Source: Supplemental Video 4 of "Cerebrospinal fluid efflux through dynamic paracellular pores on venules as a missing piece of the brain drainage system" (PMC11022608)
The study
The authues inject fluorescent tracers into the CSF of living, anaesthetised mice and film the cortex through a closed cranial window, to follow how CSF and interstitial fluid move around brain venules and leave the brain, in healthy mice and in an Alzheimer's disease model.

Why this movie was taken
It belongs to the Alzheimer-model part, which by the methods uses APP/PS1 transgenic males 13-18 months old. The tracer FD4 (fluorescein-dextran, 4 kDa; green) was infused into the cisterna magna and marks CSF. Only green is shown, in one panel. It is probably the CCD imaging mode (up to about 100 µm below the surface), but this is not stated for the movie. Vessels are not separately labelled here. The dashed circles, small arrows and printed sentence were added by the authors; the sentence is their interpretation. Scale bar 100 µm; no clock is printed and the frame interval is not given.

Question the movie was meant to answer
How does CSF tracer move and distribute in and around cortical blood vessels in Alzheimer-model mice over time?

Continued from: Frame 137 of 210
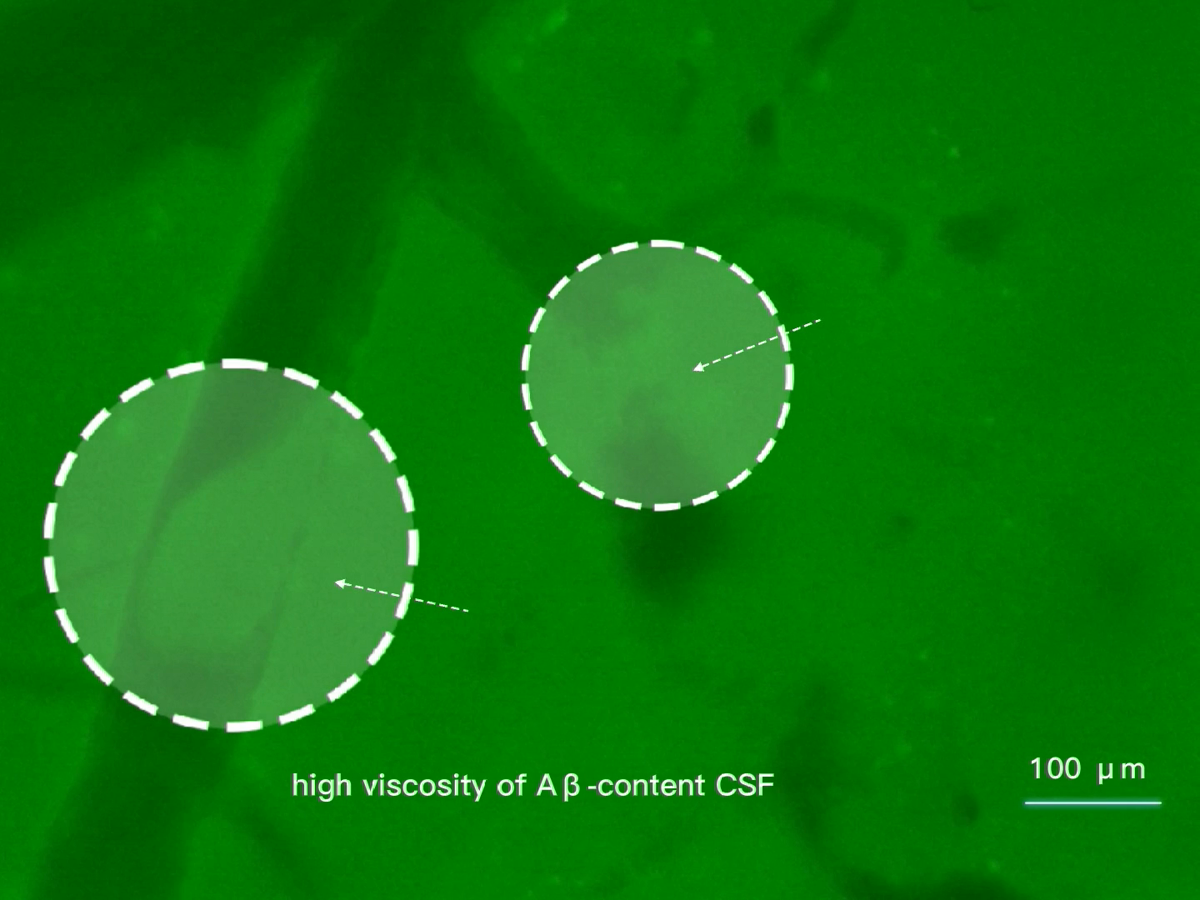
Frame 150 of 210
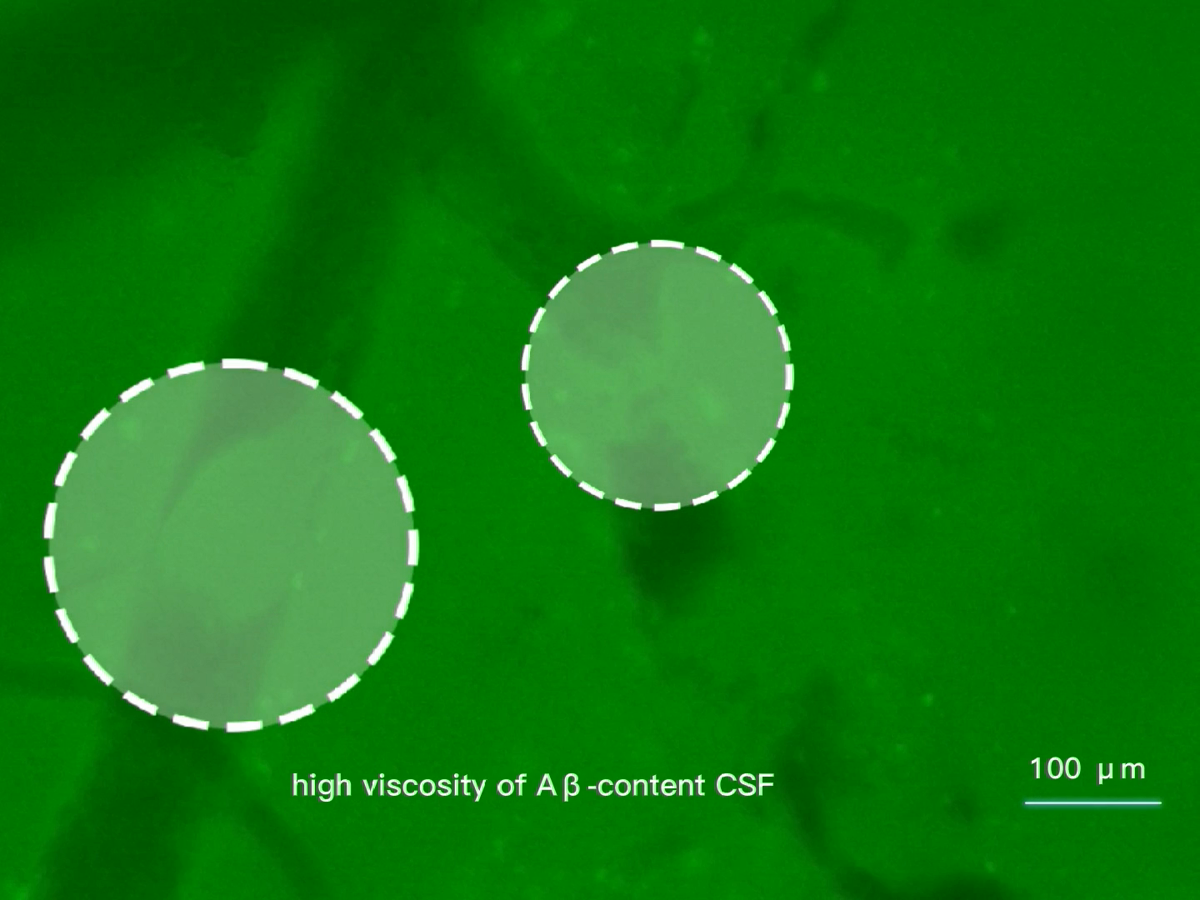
The pocket moves faster along the venule, its lower end by about 30 µm and its upper end by about 20 µm, as blood fills the former lower neck almost from wall to wall. The near-standstill of the earlier frames has given way to net displacement of both blood columns toward the top of the trunk. Whether that is the downstream direction is not shown.

The fine line can now be traced from the trunk past the pocket to the rising blood, running parallel to the straight wall. This best fits a film of blood on the venule's far wall, with the pocket inside the lumen between two such films.

Near the end the cortex also shifts quickly to another depth, probably deeper. The venule's walls blur, the dark patch gains a sharper edge and the crooked vessel below it re-emerges, much as at frame 61. The venule now differs from frame 61, so this is not repeated footage. Bright spots emerge together, as fixed tracer-laden cells or deposits would. The shrinking arrows follow nothing in the tissue, leaving viscosity untested.

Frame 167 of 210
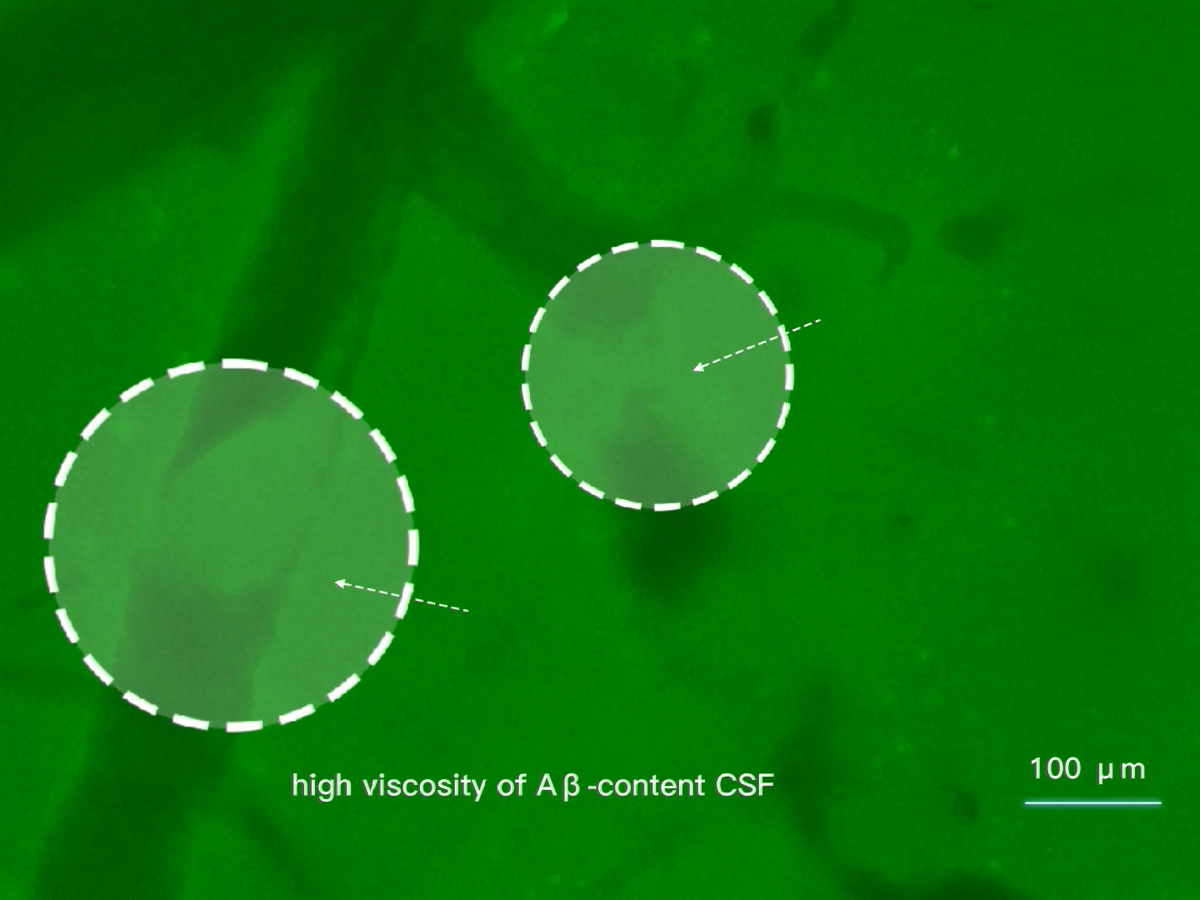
The pocket travels another 15 µm or so along the venule, both ends together, even as the cortex moves back toward the venule's depth. The blood column behind it now has a broad, concave end spanning the lumen, and the blood ahead is cut to a slanting tip. The neck has not dipped out of focus: its lower part has been replaced by the wide column, and its upper part is a thin strip along the straight wall beside the pocket.

The pocket's leading border becomes about 6% brighter than the neighbouring tissue, which it was not before. Tracer inside the pocket could do this, but light bending at a curved interface could too.

The venule's walls sharpen, while the crooked vessel and the bright spots around the dark patch pale, reversing the shift at frame 150. The line along the far wall reaches the shoulder of the blood column. In the tissue FD4 forms no front, and the growing arrows match no tracer movement, leaving inflow and viscosity unshown.

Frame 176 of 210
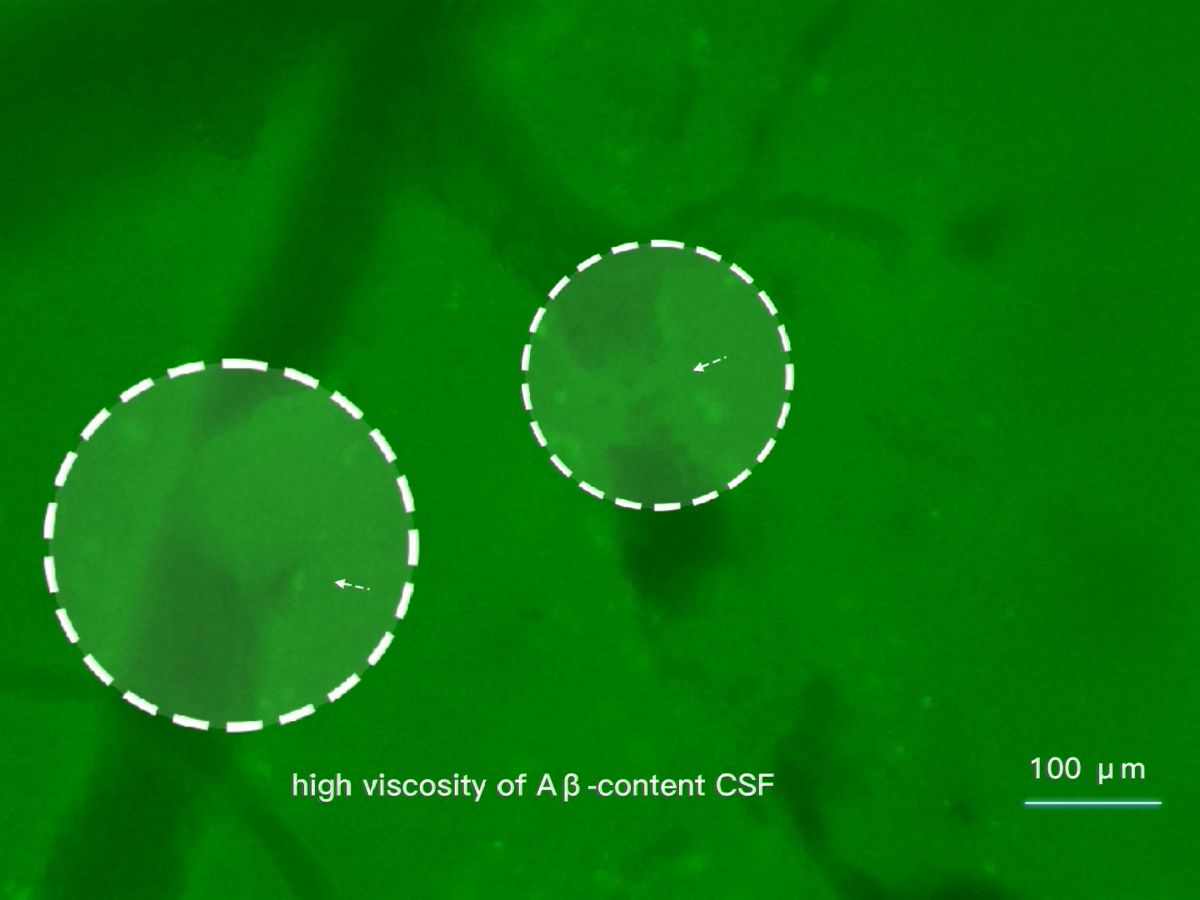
The pocket makes its last large move along the venule: its lower end advances about 24 µm and its upper end about 12 µm, leaving it rounder and shorter, with a column of blood behind it that fills the lumen. Blood ahead is pressed back to a blunt, slanting edge. Only a faint strip beside the straight wall could still link the two columns.

Partway through, the cortex slides quickly away from the venule's plane for a third time, probably deeper. The walls soften and the curved vessel's hook blurs, while the dark patch and the dark vessel end facing it sharpen and the crooked vessel re-emerges. The gap between these two ends might be a vessel turning through depth, or another interruption of a blood column. The line along the venule's far wall largely disappears, except for the streak at the shoulder of the rising blood.

Bright spots appear together in that gap and beside the streak without travelling there, as fixed tracer-laden cells or deposits would. FD4 in the tissue forms no front, so inflow and viscosity remain unshown.

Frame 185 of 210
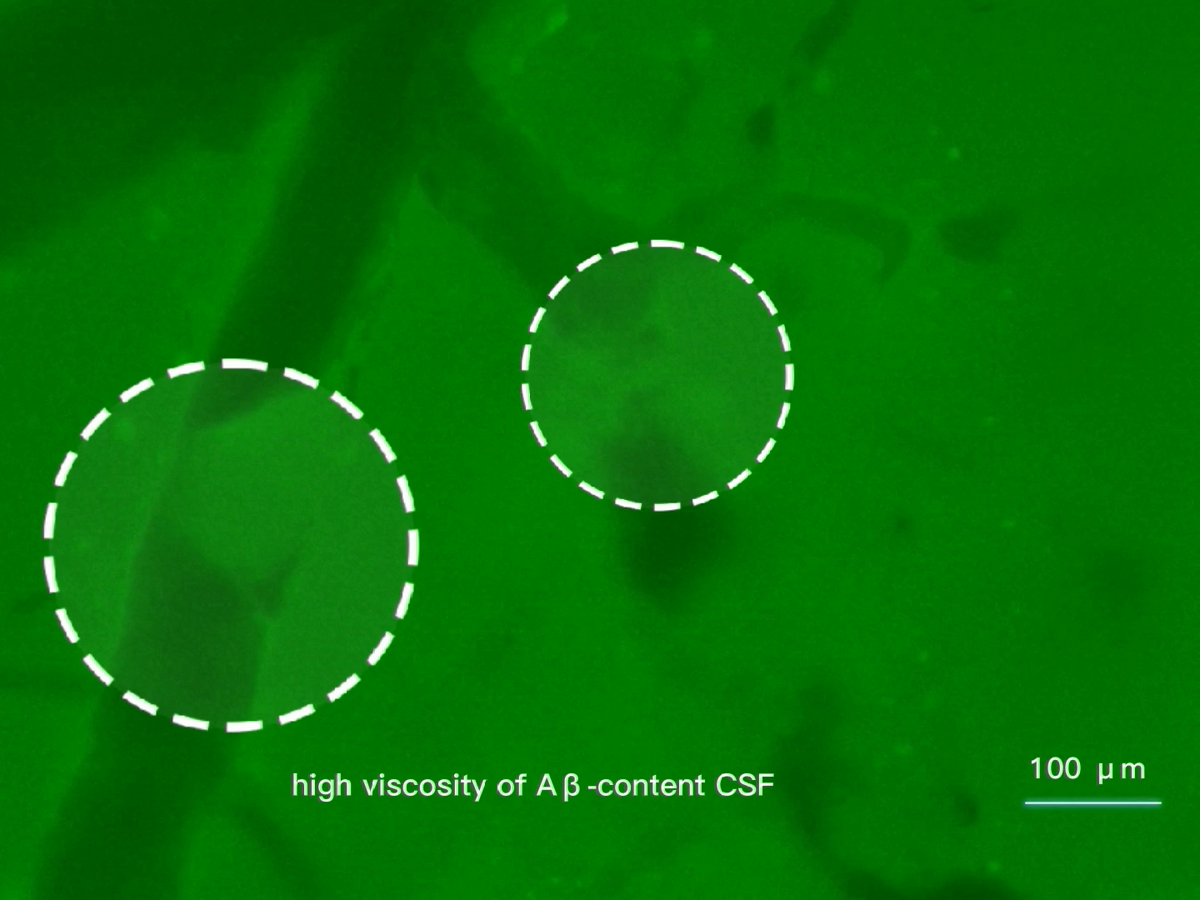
The pocket comes nearly to rest as the cortex returns to the large venule's plane, most of it in a quick step early in the interval. The venule's walls, the wide segment below and the curved vessel's hook gain crisp edges, while the dark patch blurs, the crooked vessel beneath it fades and the bright spots in the gap vanish together. Fixed cells or deposits leaving focus explain that better than cleared FD4.

The sharper view shows blood ending in smooth, curved borders on both sides of the pocket, and the straight wall running past it unbroken. This fits a plug of cell-free fluid or gas inside the lumen, held between two columns; tissue or fluid indenting the venule from above is the alternative. At the far wall the blood below ends in a short, pointed stub, which may be the wedge at the plug's edge or a tributary's mouth.

The pocket's leading border stays brighter than the tissue beside it. FD4 forms no advancing front around the venule, and the fading discs and arrows are overlay, so inflow and viscosity remain unshown.

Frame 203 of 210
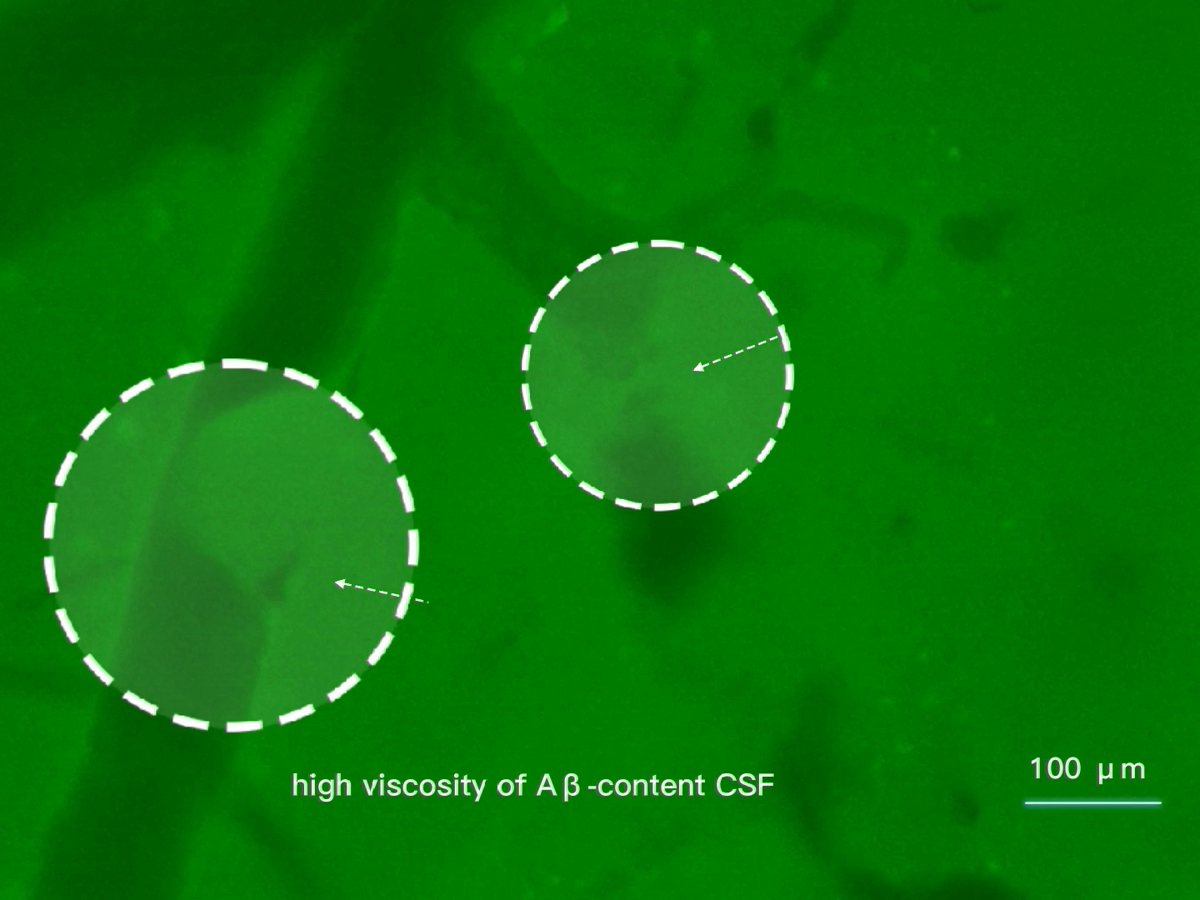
The large venule's blood probably stays continuous past the pocket. A narrow dark strip gradually becomes traceable along the straight wall, joining the two wide columns, while the pocket keeps its smooth, rounded borders. A thin layer of blood on the wall beside a plug would look like this, though an indentation from outside is not excluded. The pocket has almost stopped: its upper end creeps about 6 µm while its lower end holds, so it lengthens slightly.

The small side branch beside the neck returns, and the thin branch near the curved vessel links to it more clearly. A small depth shift probably explains this. The pointed stub sharpens and looks separated from the wide segment by a thin bright rim, as a wedge of blood partly detached from the column, or a vessel crossing at another depth, might.

FD4 in the tissue forms no advancing front, and the pocket's leading border remains brighter than its surroundings. The arrows and paling discs are drawn on, so inflow and CSF viscosity remain unshown.

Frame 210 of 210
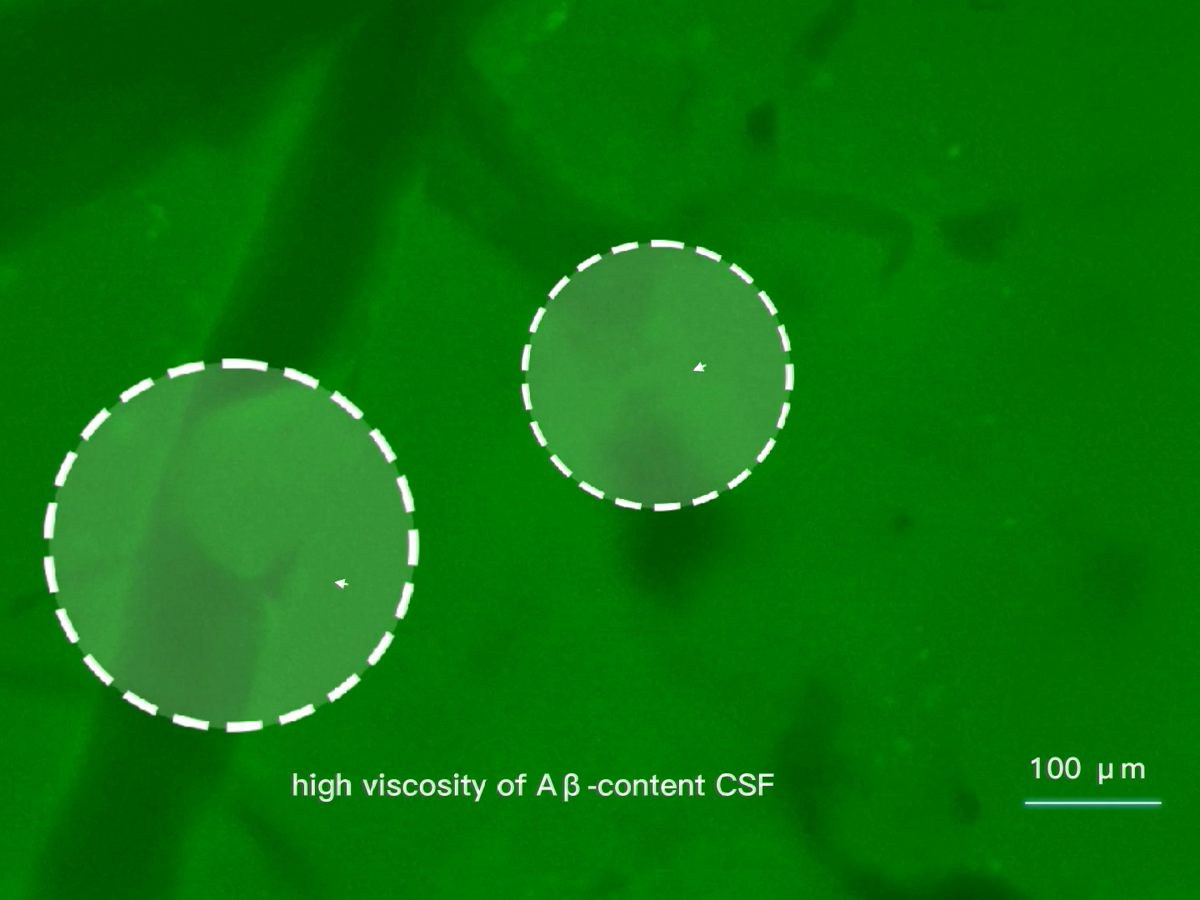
The large venule keeps nearly the same appearance to the end, so the displaced pocket has come to rest rather than returning. The narrow dark strip along the straight wall still joins the two wide columns, and the pocket keeps its rounded borders; any further creep of its upper end is about 3 µm. Its leading border is now more than 10% brighter than the neighbouring tissue, which may mean that it holds tracer, or that a curved interface concentrates light.

The pointed stub again meets the wide segment's shoulder, so its separation at frame 203 was not lasting. A wedge of blood at the edge of a plug is the likelier reading, with a tributary's mouth still possible. The side branch beside the neck and the thin branch's link to the curved vessel fade, while a few fixed bright spots sharpen, which fits another small depth shift.

FD4 in the tissue remains nearly uniform, without a front or cleared zone. The clip ends consistent with a well-mixed or slowly exchanging CSF pool; amyloid-rich, viscous CSF remains the authors' inference, since the shrinking arrows follow no visible tracer.

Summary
CSF carries FD4 around cortical vessels and can exchange with interstitial fluid, while blood leaves the vessels dark. From frame 1 to frame 210 the tissue stayed almost evenly labelled, with no advancing front; a faint, steady bright rim followed the venule's straight wall. The clear change was in the large probable venule. A rounded pocket about 145 µm long, as bright as tissue, separated its blood into two columns joined by a thin strip along the straight wall. A fine beaded line on the other side lay in line with the venule's far wall. So the pocket probably fills the lumen, with thin films of blood on both walls, and the line is probably not a separate vessel. The pocket was nearly still until about frame 118, moved along the trunk mostly by frame 172, then almost stopped. Its lower end had shifted nearly 100 µm and its upper end about 80 µm. Blood filled the lumen behind it. Landmarks stayed in place, so this was not sideways drift. The cortex also shifted focus near frames 61, 150 and 176, returning each time.

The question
The movie answers this partly. FD4 is distributed broadly around vessels and mostly excluded from their blood. The moving pocket shows displacement inside, or less likely against, the venule. It could be tracer-bearing CSF, cell-free plasma seen against glowing tissue, or a gas bubble from the window surgery; equal brightness cannot separate them. From about frame 165 its leading border became brighter than tissue, which hints at tracer but could be refraction. No frame shows FD4 crossing the wall. In healthy mouse cortex, venular blood has been measured at about 2.4 mm/s (PMC10362155), so a plug that stays in view image after image suggests blood near standstill, unless imaging was extremely fast. That could have many causes. Without a frame interval, pressure measurement or matched healthy comparison, neither drainage nor "high viscosity" is established.

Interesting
1. The pocket moved as one body, its two ends travelling the same way, with smooth borders against blood. Another field in this study shows similar gaps: a trunk continuous in Supplemental Video 6 is interrupted by bright stretches in Supplemental Video 5. I am sure of the displacement, fairly confident that it is in the lumen, and unsure what fills it. Label plasma in a second colour, take fast two-photon stacks, and use reflected light to test for gas.

2. The short streak at the shoulder of the lower column moved with the pocket's lower end, as a wedge of blood on the wall would. A fixed tributary's mouth should not travel. Confidence is moderate, because a crossing vessel could mimic it. Wall labelling and three-dimensional tracing would test this.

3. Bright spots around the neck and dark patch emerge together at frames 61, 150 and 176, without travelling there. They may be perivascular macrophages that took up FD4, or amyloid-related autofluorescence. I am fairly confident they are fixed, but not of their identity. Image before infusion, then stain for CD206 and amyloid.

